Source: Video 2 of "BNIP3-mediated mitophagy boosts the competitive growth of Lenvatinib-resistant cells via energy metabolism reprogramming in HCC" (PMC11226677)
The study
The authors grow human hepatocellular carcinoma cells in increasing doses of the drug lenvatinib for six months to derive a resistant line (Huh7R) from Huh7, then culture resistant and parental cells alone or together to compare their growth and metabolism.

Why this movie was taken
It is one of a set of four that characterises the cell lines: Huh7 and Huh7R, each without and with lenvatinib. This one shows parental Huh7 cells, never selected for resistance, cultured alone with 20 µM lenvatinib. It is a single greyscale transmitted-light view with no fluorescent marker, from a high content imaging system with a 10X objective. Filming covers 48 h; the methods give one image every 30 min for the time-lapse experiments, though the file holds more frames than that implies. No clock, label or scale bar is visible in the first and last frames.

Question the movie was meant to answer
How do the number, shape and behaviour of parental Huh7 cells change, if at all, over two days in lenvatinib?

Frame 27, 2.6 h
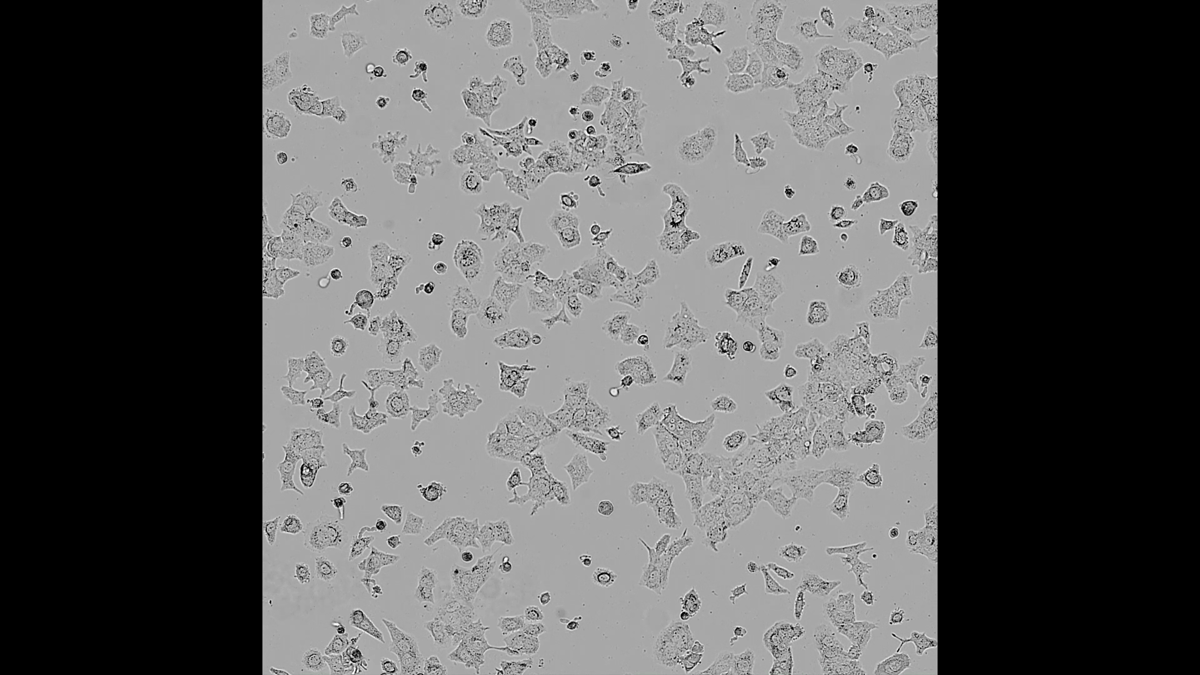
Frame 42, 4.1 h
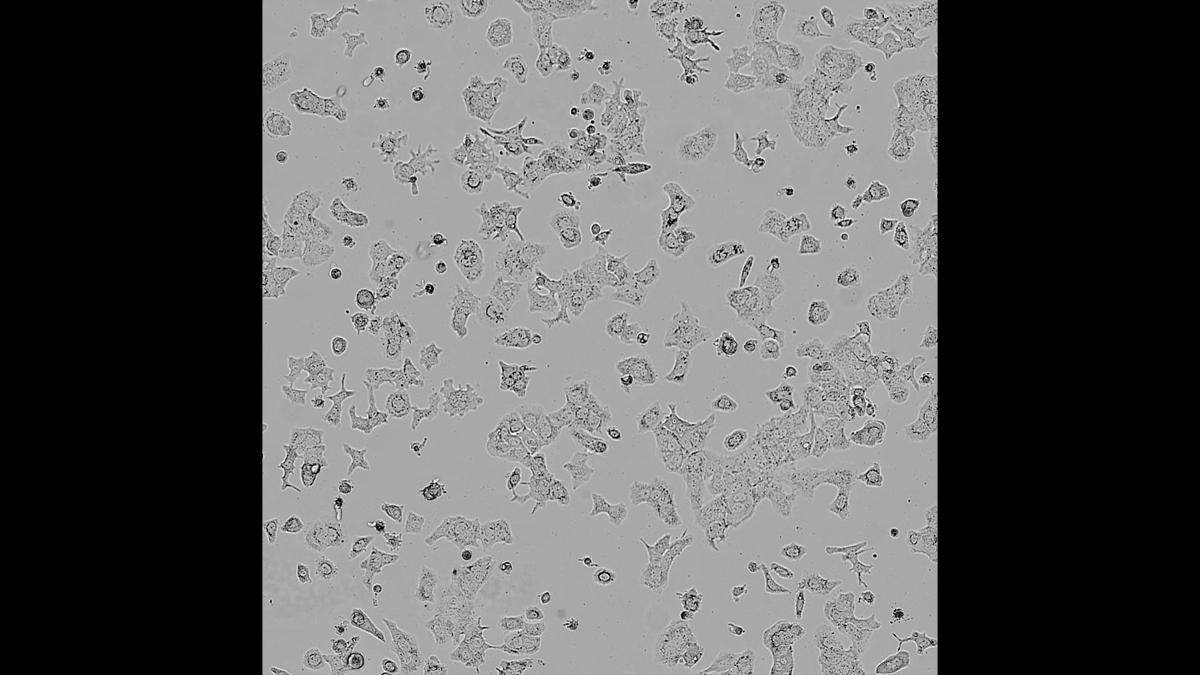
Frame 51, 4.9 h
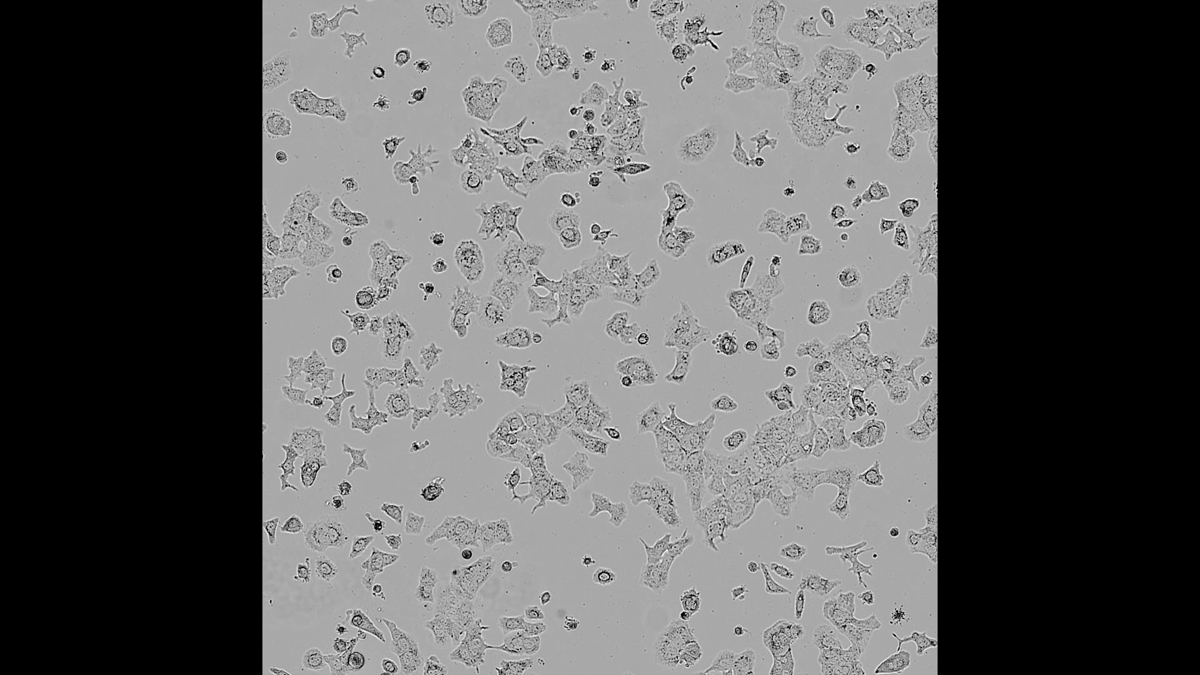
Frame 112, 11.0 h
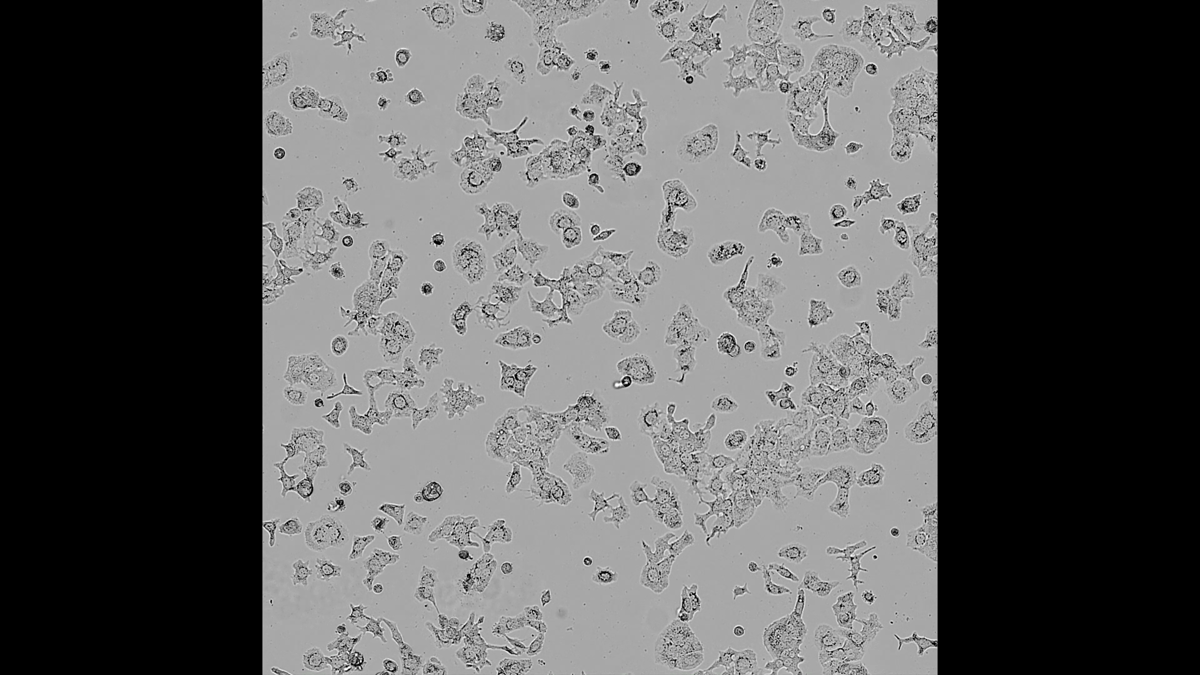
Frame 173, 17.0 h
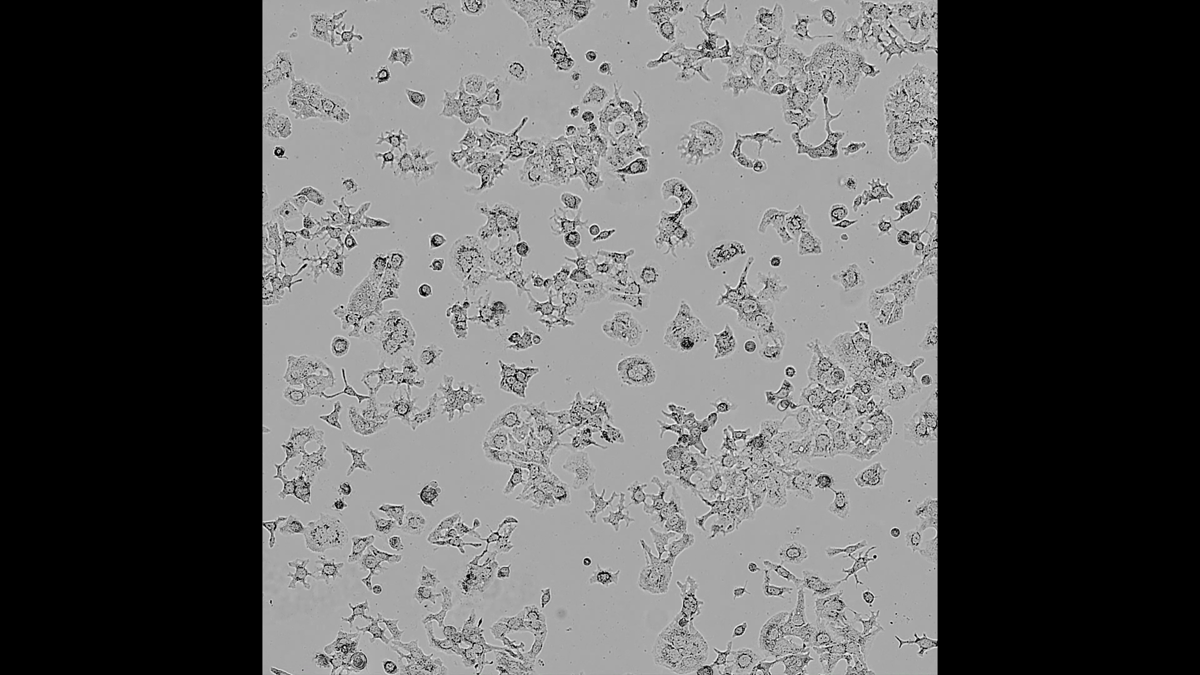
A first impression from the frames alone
A cell rounded and blebbing for about 10 h respreads without visible division. Seen: the cell is dark and blebbing from 1.3 h, a rounder body by 5-10 h with a bulge at 11.0 h, then flattens into one polygonal cell between about 12 and 15 h and is still spread at 20.5 h. A similar small spread cell occupies this place to the end, but identity across the break is uncertain. Inference: this could be recovery from near-death, slow recovery from plating damage, or prolonged mitotic arrest followed by slippage without cytokinesis. Slippage would leave a polyploid survivor, which matters in a study of how resistance begins. Clear divisions in this movie take only about two hours, so this rounding is unusually long.

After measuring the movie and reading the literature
Blebbing liver cancer cells can flatten without drug
A liver cancer cell in lenvatinib balled up and bubbled for about ten hours and then flattened without visibly dividing; six smaller cells in one untreated recording also flattened after hours of blebbing, so the drug is not needed for this kind of recovery, though its cause was not tested.

Limits first: there is no DNA, caspase or membrane label, one field per condition, and 30 min between images. Cause and mechanism are therefore untested. What is seen is shape.

The event is real (n = 1). In the treated movie a body right of centre is blebbing from 1.3 h, nearly circular at 10.3 h, angular by 12.3 h and spreading by 15-18 h, with no two-daughter image at 0.5 h sampling. It is not cleanly single-celled. At 0.9 h a spread cell with two nucleolus-like dots sits with two small blebbing neighbours; at 1.4 h only a large blebbing body and one small sphere remain. The 11 h bulge is a clear round body that leaves the rim by 12.0 h, just as flattening begins.

In untreated Huh7 (Video 1), 6 bodies, hand-picked from 33 displayed long tracks, bleb early and respread at about 7-16 h. In the treated movie 7 others of 34 do likewise. So lenvatinib is not required for this kind of recovery. The match is imperfect: none of the six is as large as the target (124-264 against 459 px) and only two were spread at 0 h. Many other long round bodies never respread. Round-body counts are 34 treated and 18 untreated at 10 h, so the drug may prolong rounding; single fields cannot tell. Video 6 duplicates Video 1, and the Huh7R movies are not testable by this detector.

Slippage is disfavoured, not excluded. The one division followed in the treated field, at (402,57), passes through a smooth bleb-free sphere at 13.0-14.0 h and is two bodies at 14.5 h; the target never does. Lenvatinib-linked G2/M accumulation is in print. Recovery from caspase activation is untested.

The most unusual reading left is engulfment and release. Entosis occurs in Huh7 under starvation or detachment, and inner cells left their hosts in 4 of 13 MCF7 cases. Overlap, detachment or a bleb would look the same here.

The closest known result opened is reversible blebbing that delays attachment of stem cells. What is left as new is only its appearance in Huh7 after overnight attachment, in two fields. The paper does not mention it in the text, Fig. 1, Supplementary Fig. 1 or legends examined. Low interest.

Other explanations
Two-cell merger, engulfment and release, about 12%. For: three bodies become two, the body is the largest of the picked respreaders, and a sphere leaves just before respreading; a second treated body at (431,490) follows an apparent two-cell pair, with a small body beside it at 11.3-12.3 h, so 2 of 8 treated respreaders including the target. Against: 30-min gap; overlap, detachment, a bleb or passing debris fit too. Needed test, not possible here: two-colour nuclear or membrane label.
Recovery from caspase-driven near-death (anastasis), about 10%. For: shrinking, blebbing, recovery. Against: the drug stays present, whereas the described recovery follows removal of the stress (PMC5655817); similar events in untreated cells. Needed test, not possible here: caspase reporter.
Mitotic arrest with slippage, about 5%. For: long rounding, no daughters; lenvatinib-linked G2/M accumulation and chromosome misalignment in print (PMC13045141). Against: nucleolus-like dots within 30 min of rounding, blebs for hours, untreated cases, and the one followed division of a long-rounded treated cell completed. Mitotic entry inside the 30-min gap is not excluded. Needed test, not possible here: H2B or DNA content.
Artefact of repeated frames or focus, about 1%: the changes span many distinct images before the 21.4 h jump.
Remaining about 7%: other or mixed causes.

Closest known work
Nearest: PMC6414319 (opened, opening passages): dynamic, non-apoptotic blebbing of freshly plated human embryonic stem cells that delays attachment. Same: reversible blebbing before spreading. Differs, and all that is left as new: hours-long blebbing and respreading in Huh7 after overnight attachment, in one treated and one untreated field.
PMC4807848 (opened, passages): spread cells that round carry bleb-like protrusions. Differs: trypsin-detached CHO and 3T3, no hours-long follow-up seen in the passages.
PMC5655817 (opened, passages): anastasis review. Same outline; caspase shown and stress removed.
PMC5624876 (opened, passages): entosis in adherent MCF7; inner cell left in 4 of 13, outer cell rounds then flattens. Same sequence as the rival; cell-in-cell shown directly.
PMC10787830 (opened, passages): entosis in Huh7 and other liver lines under starvation or detachment; sorafenib had no significant effect. Lenvatinib and release not seen in the passages read.
PMC13045141 (opened, passages): lenvatinib-linked G2/M accumulation and misaligned chromosomes. Slippage or respreading not seen in the passages read.

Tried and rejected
First texture-based tracker merged the target with neighbours (4400-6500 px) and was discarded. The watershed could not split the three-body cluster at 0.9 h (one 1255 px object), so no volume balance is claimed. Treated against untreated counts: 34 against 18 round bodies at 10 h, same lean with scaled thresholds; not claimed as a drug effect (one field each, threshold-dependent, sharp fall around the 21.4 h break) but reported because it goes against full drug independence. Scaled counts in the Huh7R movies not validated. Video 6 rejected as a second control (duplicate of Video 1). Respreading rates not given: bodies were picked by eye. Of the six untreated bodies, (764,640) is crowded by others from about 14 h, so division there is not excluded, and (271,421) lies at the field edge. Identity to the end of the movie not relied on.

